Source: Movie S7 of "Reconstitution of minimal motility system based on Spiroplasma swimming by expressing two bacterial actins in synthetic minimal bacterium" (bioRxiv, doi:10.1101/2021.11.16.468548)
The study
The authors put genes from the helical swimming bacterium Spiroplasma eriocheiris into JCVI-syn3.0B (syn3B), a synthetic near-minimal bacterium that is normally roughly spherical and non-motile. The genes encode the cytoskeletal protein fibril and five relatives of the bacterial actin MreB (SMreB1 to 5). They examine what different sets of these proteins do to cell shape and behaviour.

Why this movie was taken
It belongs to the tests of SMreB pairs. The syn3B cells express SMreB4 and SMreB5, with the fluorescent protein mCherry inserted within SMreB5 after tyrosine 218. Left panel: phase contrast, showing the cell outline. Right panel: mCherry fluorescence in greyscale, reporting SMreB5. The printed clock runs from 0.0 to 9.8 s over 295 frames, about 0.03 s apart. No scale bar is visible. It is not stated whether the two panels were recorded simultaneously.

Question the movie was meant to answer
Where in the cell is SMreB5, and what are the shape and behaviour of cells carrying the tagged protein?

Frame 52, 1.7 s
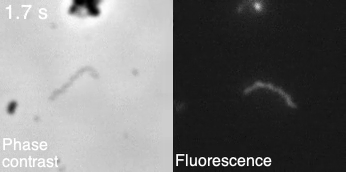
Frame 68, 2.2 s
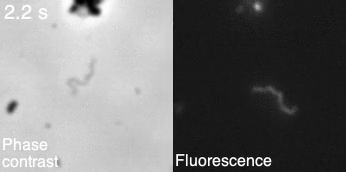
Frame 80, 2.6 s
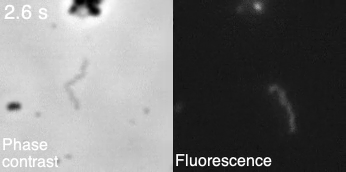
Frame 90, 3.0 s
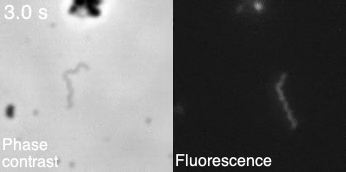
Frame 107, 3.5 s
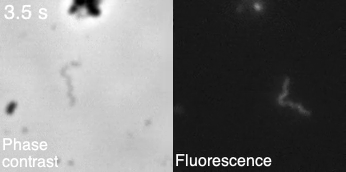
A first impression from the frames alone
A hinge returns at about the same quarter position for some 8 s and bends both ways. The corner sits about a quarter of the way from this end in many separated frames (around 1.7, 2.8 to 3.1, 3.9, 4.5, 6.2 and 8.7 to 9.5 s), although other bends come and go between. It bends one way at 1.7 and 6.2 s and the opposite way at 3.0, 4.5 and 9 s. A fixed site that yields in either direction suggests a joint in the scaffold, such as an overlap or gap between filament bundles, more than permanent pre-curvature. The phase-contrast thread also often bends near its upper quarter (1.7, 3.9, 8.9 s); if it is the same cell, the hinge outlasts one recording. Positions are estimates by eye, and rolling of a curved cell could also reverse the bend.

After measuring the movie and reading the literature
One synthetic cell keeps a side-switching bend
In one of eight cells measured, a swimming minimal cell keeps a bend of about 30 to 40 degrees a quarter of the way from one end, and the bend changes side in steps, which fits a lasting crook seen from opposite sides as the cell rolls better than it fits a loose hinge, though rolling was not measured directly.

First, what is missing. Body roll, tilt out of the image plane and handedness could not be measured, so the mechanism below is inference. The bend was found in 1 of 8 cells traced, counting both panels of Movie S7 as one cell (same debris, similar length).

The observation holds. I traced the fluorescent thread with its ends tracked. Sharp kinks come and go along the body. Between them a gentler bend stands at 0.25 of body length and is the strongest bend in 15 of 19 half-second blocks. The phase panel, recorded in different poses, has one at 0.27 in 11 of 19. The clustering is weaker in the first half of the movie, and corners above 50 degrees are not concentrated there.

The reader preferred a joint that yields either way. The bend sits near plus or minus 30 to 40 degrees and is seldom straight: 80% of 199 frames exceed 20 degrees, against 6-23% at control sites in fluorescence; phase controls are less clean. When the bend changes side, the helical waves in the rest of the body invert, with correlations of -0.95 (6 episodes, p=0.032) and -0.79 (4 episodes, p=0.143); a simpler average gave -0.56. Half a turn of a lastingly bent helix would look like this. So would a two-state switch of curvature tied to handedness.

Several measurements do not help. The site is slightly noisier than the mean control in all three quiet runs, as a soft joint would be, though within the range of other sites. Foreshortening is absent in strict quiet frames and weak elsewhere. Changes of side are not shown to follow kinks: 5 of 6 against 3.5 by chance, and 4 of 5 against 4.9 in phase.

SMreB5 is brightest near 0.3 in ten of ten one-second blocks. Bending alone adds about 9%, so a modest excess is possible and a gap is unlikely; the cause of the bend is untested.

None of seven other cells has a bimodal standing bend, but four have some favoured bend site, so a favoured site alone is ordinary. With one tagged and one untagged SMreB4/5 cell, an individual quirk or an effect of the tag cannot be told apart.

The preprint's text and Fig. 3E do not mention the bend. The nearest paper opened, PMC13310577, images the same labelled system and describes travelling kinks. What remains new is a lasting, side-switching bend in one cell.

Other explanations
1. Two-state (bistable) curvature whose sign follows local helicity, without roll, about 20%. For: stepwise flips, long dwell, inverted body pattern. Against: nothing decisive.
2. Soft joint at a gap or overlap (first reader), about 15%. For: fixed site, both signs, slightly noisier than the mean control in 3 of 3 quiet runs, brightness excess that allows an overlap. Against: avoids zero, rest of body inverts with it, no dim gap. A hinge between stiff arms held in a plane can be bimodal too (PMC8233940, abstract only).
3. Kinks pausing or starting at a preferred site, about 5%. For: some kinks begin near this end. Against: sharp kinks move on while the gentler bend stands.
4. Tracing, helix-projection or post-hoc site selection, about 5%. For: site chosen after the fact; favoured sites occur in 4 of 7 other cells. Against: bimodality in both panels and in 0 of 7 other cells.

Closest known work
Nearest opened: PMC13310577 (passages), live imaging of the same MreB4/MreB5-mCherry syn3 system. Same: mCherry-labelled MreB5 along motile helical cells, kinks travelling along the body. Differs: no standing bend in the passages read. What is left as new is only a lasting, sign-switching bend at one body position in one cell.
PMC9710875 (published version of the source; keyword search): bend, kink and hinge words matched only its reference list, so its figures and movies are unchecked.
PMC9663586 (passages): Mycoplasma capricolum with Spiroplasma MreBs/fibril; bending, irregular kinks, some stiff and some flexible cells; no fixed bend.
PMC8432965 (passages): review; kinks are handedness boundaries and the two sides counter-rotate, a source of roll; no fixed bend.
PMC7099143: unavailable. PMC8233940: abstract only.

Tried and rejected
Strict quiet-frame test left 46 fluorescence and 4 phase frames, too few for phase. Flips tied to kinks: not significant in either panel. Length as a test of roll: weak or absent. Sharp corners cluster at the quarter: fails above 50 deg. One-way kink travel: judged by eye from the kymograph only, with a sequence near frames 97-112 that runs the other way, so not claimed. dMreB3 and syn3Bsw traces have many gaps, so their absences are weak.

